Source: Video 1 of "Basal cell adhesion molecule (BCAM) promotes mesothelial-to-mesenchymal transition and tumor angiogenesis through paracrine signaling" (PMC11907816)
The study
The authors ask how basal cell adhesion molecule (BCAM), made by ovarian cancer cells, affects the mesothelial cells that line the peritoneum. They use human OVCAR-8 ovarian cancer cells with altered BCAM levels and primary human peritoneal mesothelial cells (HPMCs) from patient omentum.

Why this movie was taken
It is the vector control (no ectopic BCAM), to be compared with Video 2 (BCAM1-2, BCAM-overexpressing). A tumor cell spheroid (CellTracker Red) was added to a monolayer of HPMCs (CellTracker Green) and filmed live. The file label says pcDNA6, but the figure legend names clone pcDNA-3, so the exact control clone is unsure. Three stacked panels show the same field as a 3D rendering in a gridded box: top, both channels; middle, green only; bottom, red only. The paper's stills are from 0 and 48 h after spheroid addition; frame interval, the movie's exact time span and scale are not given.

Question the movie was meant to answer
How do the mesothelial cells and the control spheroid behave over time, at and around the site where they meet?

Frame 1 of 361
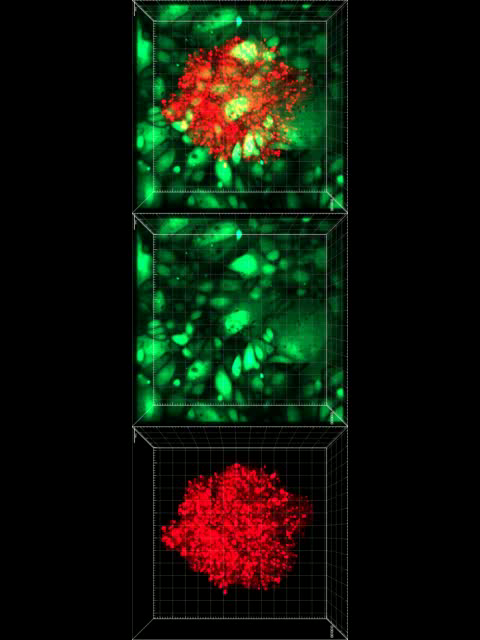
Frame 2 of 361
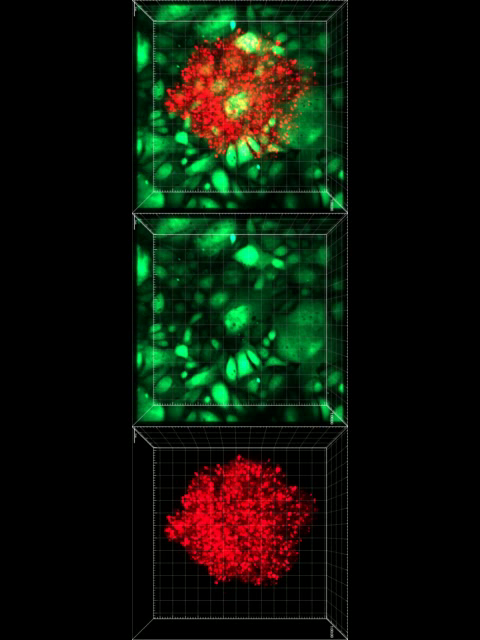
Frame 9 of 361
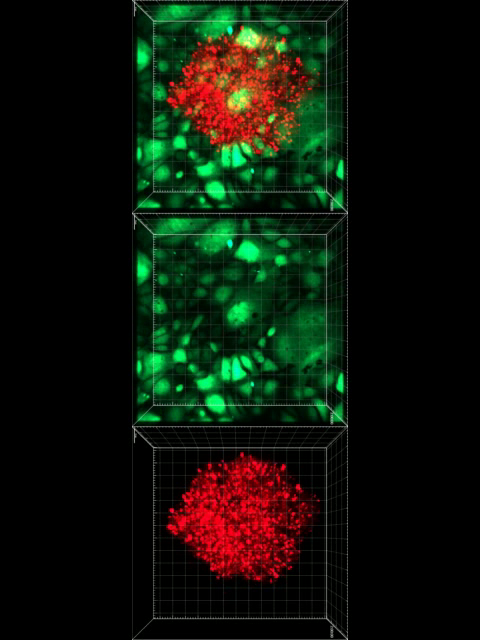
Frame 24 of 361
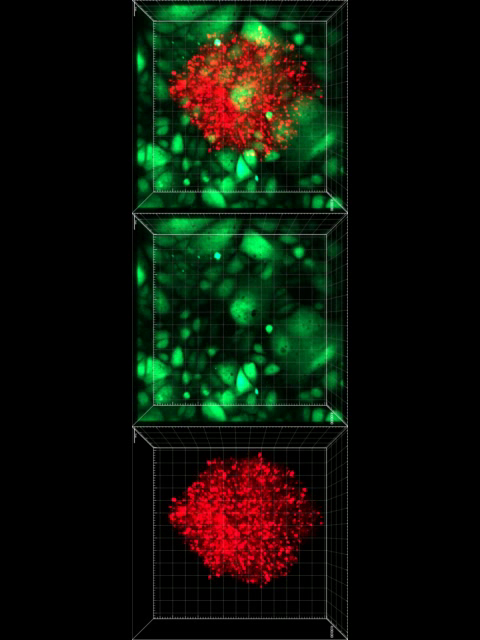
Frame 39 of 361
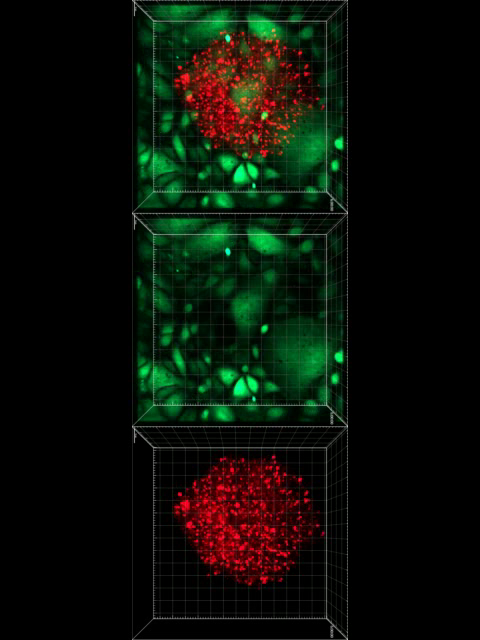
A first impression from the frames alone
One broad HPMC survives under the tumor for 48 h while most smaller neighbours in the footprint disappear. Frames show the central cell contracting, respreading, turning its polarity and remaining, while nearby labelled cells fade or leave. The large flanking HPMC also persists at the margin. Primary HPMC cultures are heterogeneous and can contain large, flat senescent cells with altered adhesion. I infer that cell size, senescence or adhesion strength may decide which HPMCs resist clearance, so clearance could be selective rather than uniform.

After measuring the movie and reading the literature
One lining cell stays under the tumor clump
As an ovarian cancer cell clump clears the lining cells beneath it over about two days, one cell near the centre stays, spreads, then shrinks and nearly stops moving, while at least one cell of similar size leaves early, so size alone does not explain who stays.

First, what is missing or came out against. Senescence, adhesion and viability cannot be tested in these movies. A size rule fails on the few cells that can be counted: of the three largest objects in the control footprint, one stayed and two left, and Video 2 keeps no large cell at its end. My own earlier alternative, central position, also met a counterexample: in Video 2 all three cells nearest the centre left.

What is seen is one mesothelial cell that stays beneath the control spheroid through all 49 real time points. It begins compact and bright, near the centre. As ground opens around it, it spreads almost threefold, then shrinks to about half its peak area. By the end it hardly moves, 1.1 px net in six steps, against 14.5 px for the large flanking cell, and has ridges and curled edges. It loses about 40% of its green signal while the flanking cell loses about 20%, so dye loss explains part. It may be a living contracted cell or a dying remnant.

Around it the footprint core empties: segmented objects fall from 13 to 1 by half-way, and the dark fraction reaches 0.77. Some neighbours leave rather than vanish: the 505-px cell, nearly as large as the retained 556-px one, is outside and bright by step 6. Others fade and their fate is unknown. A small bright object also remains beside the retained cell, so the large cell is not strictly alone. The flanking cell lies mostly outside the footprint and tests nothing.

One point favours size: the largest footprint cell in Video 2 was among the last to leave. Against senescence as protection, published work found senescent mesothelial cells cleared more.

I therefore read this as ordinary, incomplete clearance that left one cell, for reasons these data cannot settle.

The source paper's Fig. 3D shows this very cell at 48 h without discussing it in the passages read; the supplement holds nothing on this experiment. The text calls movement from control spheroids much weaker or nearly absent, yet this control footprint empties considerably. The nearest known result is locally slowed clearance at topological defects. Only the life history of one cell is left as new, and the founding clearance paper could not be opened. A useful test would score area, position and fate of every footprint cell over many spheroids, with a death dye.

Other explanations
1. Starting position, about 20%. For: it began nearest the footprint centre, 7 px away, the other 16 tracked objects at 19-64 px. Against: in Video 2 all three cells nearest the centre (12, 20 and 23 px) left, 0 of 3 retained.

2. Size, senescence or strong adhesion protects the cell (first reader), about 10%. For: largest footprint object by thresholded area; the largest Video 2 footprint cell left late. Against: 1 of 3 largest stayed in the control and none of the largest in Video 2 is seen to stay; a small bright object also remained in the control; no marker was imaged; in a cell-line study senescent mesothelia were cleared more.

3. A cell property other than size, such as contractility, anchorage or low motility, about 15%. Not tested, not excluded.

These concern why it stayed. Separately, a dying or dead adherent remnant in the last third is about 45% likely. For: shrinkage, ridges, near-standstill. Against: no death dye; no fragmentation or rounding; part of the signal loss is shared by the flanking cell.

4. Artefact (cell replacement, display scaling) under 5% for the retention itself: the outline is continuous and cells outside stay visible under the same display. Bleaching does inflate the absolute dark fraction; the core-to-outside mean ratio still falls from 1.16 to about 0.5.

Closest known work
Nearest opened: PMC8337086. Spheroids clear mesothelial layers more slowly at topological defects with inward flow. Same: clearance varies locally because of the mesothelial layer. Differs: collective flow and density, not a single retained cell. Left as new: only the description of one cell that stays, spreads and then shrinks.

PMC10694112 (opened): senescent MeT-5A are cleared and extruded more; opposite in direction to the finding's proposal; single cancer cells, cell line.

PMC9842900 (opened): same group's earlier assay; BCAM spheroids opened gaps 'in contrast to control'; no single-cell fate in passages read.

PMC10804625 (opened): HDAC1-3 inhibition reduces clearance of MeT-5A; population level.

PMC5847236 (opened): models of shoving with unequal resistance; theory.

PMC12110144 (opened): clearance by endometriosis and OVCAR8 spheroids; no retained cell in passages read.

PMC3269166 (Iwanicki 2011) not available. PMC11148043 and other HPMC senescence papers: abstracts only.

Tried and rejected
Template tracking of the central cell is withdrawn as identity evidence: its high score (0.89) is false comfort, because from about step 24 the tracker sits at a fixed place at the cell's dim edge or on the box grid. Identity rests on masks and the hour-by-hour sheet. Late positions of the 173-px control track and the 339-px Video 2 track are likewise at background level and not used. In a check, 4 of 17 control tracks stopped at once from crop limits, and six never crossed the footprint edge to step 48; several of those lock onto background or other objects, so no survival-versus-area statistic is given. A check segmentation crashed and its footprint was contaminated by grid lines; redone. Late core counts of 1-8 include fragments of the central cell. The speck track was not used for drift. Relative darkness in Video 2 fails after step 28 because its outside reference darkens.

